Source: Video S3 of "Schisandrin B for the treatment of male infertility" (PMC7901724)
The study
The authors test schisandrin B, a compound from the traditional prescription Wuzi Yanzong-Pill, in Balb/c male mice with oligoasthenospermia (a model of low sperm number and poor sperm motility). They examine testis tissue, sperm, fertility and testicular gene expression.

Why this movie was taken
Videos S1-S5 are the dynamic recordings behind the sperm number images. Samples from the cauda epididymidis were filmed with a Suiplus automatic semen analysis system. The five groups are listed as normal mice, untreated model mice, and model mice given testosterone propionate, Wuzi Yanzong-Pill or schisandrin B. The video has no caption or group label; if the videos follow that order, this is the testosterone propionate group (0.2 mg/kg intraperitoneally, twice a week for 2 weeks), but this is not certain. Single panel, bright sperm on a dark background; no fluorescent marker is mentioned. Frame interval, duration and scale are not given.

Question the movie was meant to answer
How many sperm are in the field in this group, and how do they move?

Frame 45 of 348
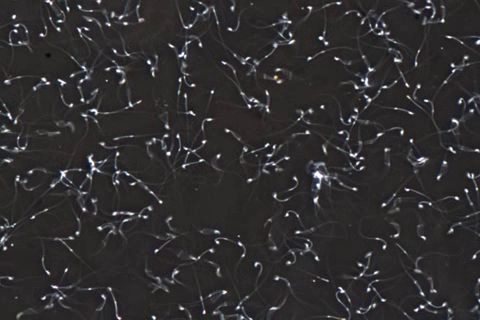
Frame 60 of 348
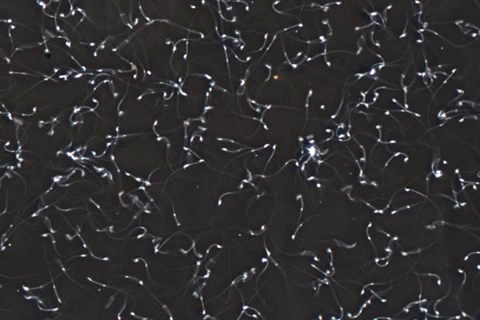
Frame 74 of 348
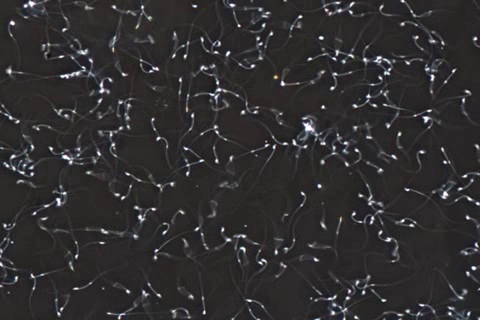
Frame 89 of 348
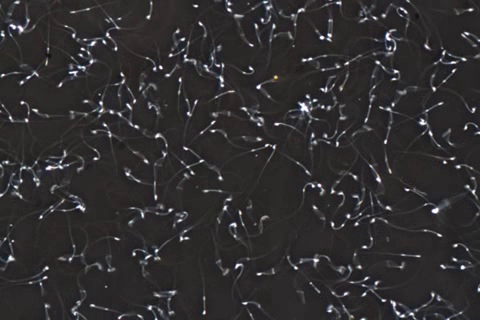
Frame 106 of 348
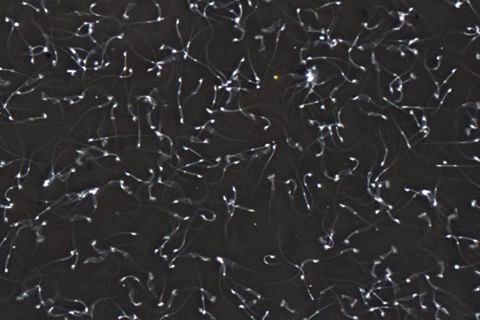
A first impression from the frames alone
The knot's apparent reversals join into one circular path, so it may be a single steadily turning unit. The notes describe the knot as heading out, lingering, turning back, standing upright and leaving again. Joined across the sheets, these moves look like one smooth turn: toward the side edge (about 20-50), down the field (60-80), back (89-100), up (106-119) and toward the edge again (129-144). That is roughly a full circle about two midpiece lengths across, far tighter than the large clump's arc. A bright rounded end leads and a blurred flagellar fan trails, much like the closed loops seen later. Inference: it could be one folded or coiled sperm, or a few cells with a fixed asymmetry, rather than a raft of many. Crowding after frame 119 makes its identity less secure.

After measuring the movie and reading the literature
Two small sperm knots swim in circles
In two of the five movies a few mouse sperm joined at their heads swim as one unit in clockwise loops without reversing, but single sperm in the same films also circle, so the joining is not shown to be the cause.

What could not be tested comes first: rolling and cheek side are unresolved, and nothing separates "joined, therefore circling" from ordinary circling. Single-looking sperm circle both ways in these films.

The path is real. A knot leaves a large clump and one bright core can be followed from frame 5 to 168. From frame 10 to 138 it turns 441-476 degrees clockwise with no reversal at 31-frame or longer smoothing; at 11 frames there is backward wobble up to 15 degrees. The path crosses itself and makes an egg-shaped loop of 29 by 49 pixels, not a steady circle. An independent tracker agrees in two pieces. After frame 138 the turning is unclear.

It is not one folded cell. Three to four midpieces with separate end dots show at frames 42, 93 and 119.

A stuck sperm complicates the lap: the knot slows and turns sharply beside it at frames 84-108. But about 200-230 degrees of turn came earlier, and fast turning went on afterwards, so contact is not the sole cause.

It repeats in one of four other movies: a VideoS2 group of about two to four cells makes over three clockwise laps. Of ten small knots followed, two closed a loop; of the other eight, three left the field, one stalled and one had uncertain identity. Tracks as a whole show no handedness, 62 clockwise to 65 counter-clockwise here. The groups turn at about the 90th percentile of tracks, so they are not exceptional.

Does a side-lying tail steer? Mixed. It lies inside the turn at frames 22-88, and inside light exceeds outside light in seven of nine VideoS2 windows. But in the first 120 frames of VideoS2 the two sides are equal at the same turning rate, and here they are equal at frames 50-75.

The source letter, read in full, reports averages only; Figure 2 and the supplement document show no knot. The nearest paper, PMC4354980, shows that non-rolling mouse sperm circle and that attachment prevents rolling, yet its free trio swam nearly straight. Peromyscus groups swim straighter with size.

Reading (inference): head-joined sperm that cannot roll keep one turning bias. What is new is small: two free groups that close laps, against reports of straighter paths. The cause is untested.

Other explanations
(1) One folded or coiled sperm: against, 3-4 midpieces in three frames; 0.03. (2) Different cells at different times: against, continuous core and two trackers; 0.03 before frame 138, not excluded after 144. (3) Field-wide flow or handedness: against, stuck sperm stay put and tracks split 62 clockwise to 65 counter-clockwise here, 11 to 14 in S2; 0.03. (4) Pivot or tether on the stuck sperm: for, slow sharp turning beside it at 84-108; against, about 200-230 deg of turn came before frame 84, and turning stayed fast (130-159 deg in 30 frames) over 108-138, although its tails still cross the stuck cell to about 124; 0.1 as main cause, 0.4 as contributor. (5) Ordinary circling that owes nothing to grouping: for, sperm that look single circle both ways (S4 +425 and -355 deg, S2 -237 and -205 deg); nothing here separates it from the best explanation except that the group shares one path; 0.2. (6) Chance in a crowd: against, over three laps in sparse VideoS2; 0.03.

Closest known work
Nearest, opened: PMC4354980, mouse sperm. Same: non-rolling sperm circle, clockwise or counter-clockwise by which cheek faces up; sperm join at the head in duos and trios; attachment prevents rolling; a surface-tethered duo spins. Differs: its free non-rolling trio swam about linearly. Left as new: free head-joined groups closing laps, 2 groups. Opened: PMC4123693, Peromyscus groups swim more linearly with size; PMC11584178, linked house-mouse sperm rare (3 cases), no faster or straighter than singles. Only passages around search words were read. Abstracts only: PMC8471468, PMC8249298.

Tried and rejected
First head tracker did not recover the knot, so its counts were dropped; the second did. Single-circle fit to the full path rejected. A common clump-and-knot handedness: the clump turns about 200-225 deg clockwise, but with no field bias this is one more case, not a rule. My first statement that the VideoS2 laps show no sharp peak was unmeasured: in 30-frame steps they are 35-133 deg with the call-22 fit and 57-98 with the call-42 fit, all clockwise, and the largest is at 90-120 when other sperm cross or join. Many high-turn tracks in crowded fields, and a spinning bright dot in S2 (+1699), are not confirmed free swimmers. No speed in micrometres: no scale or frame interval.

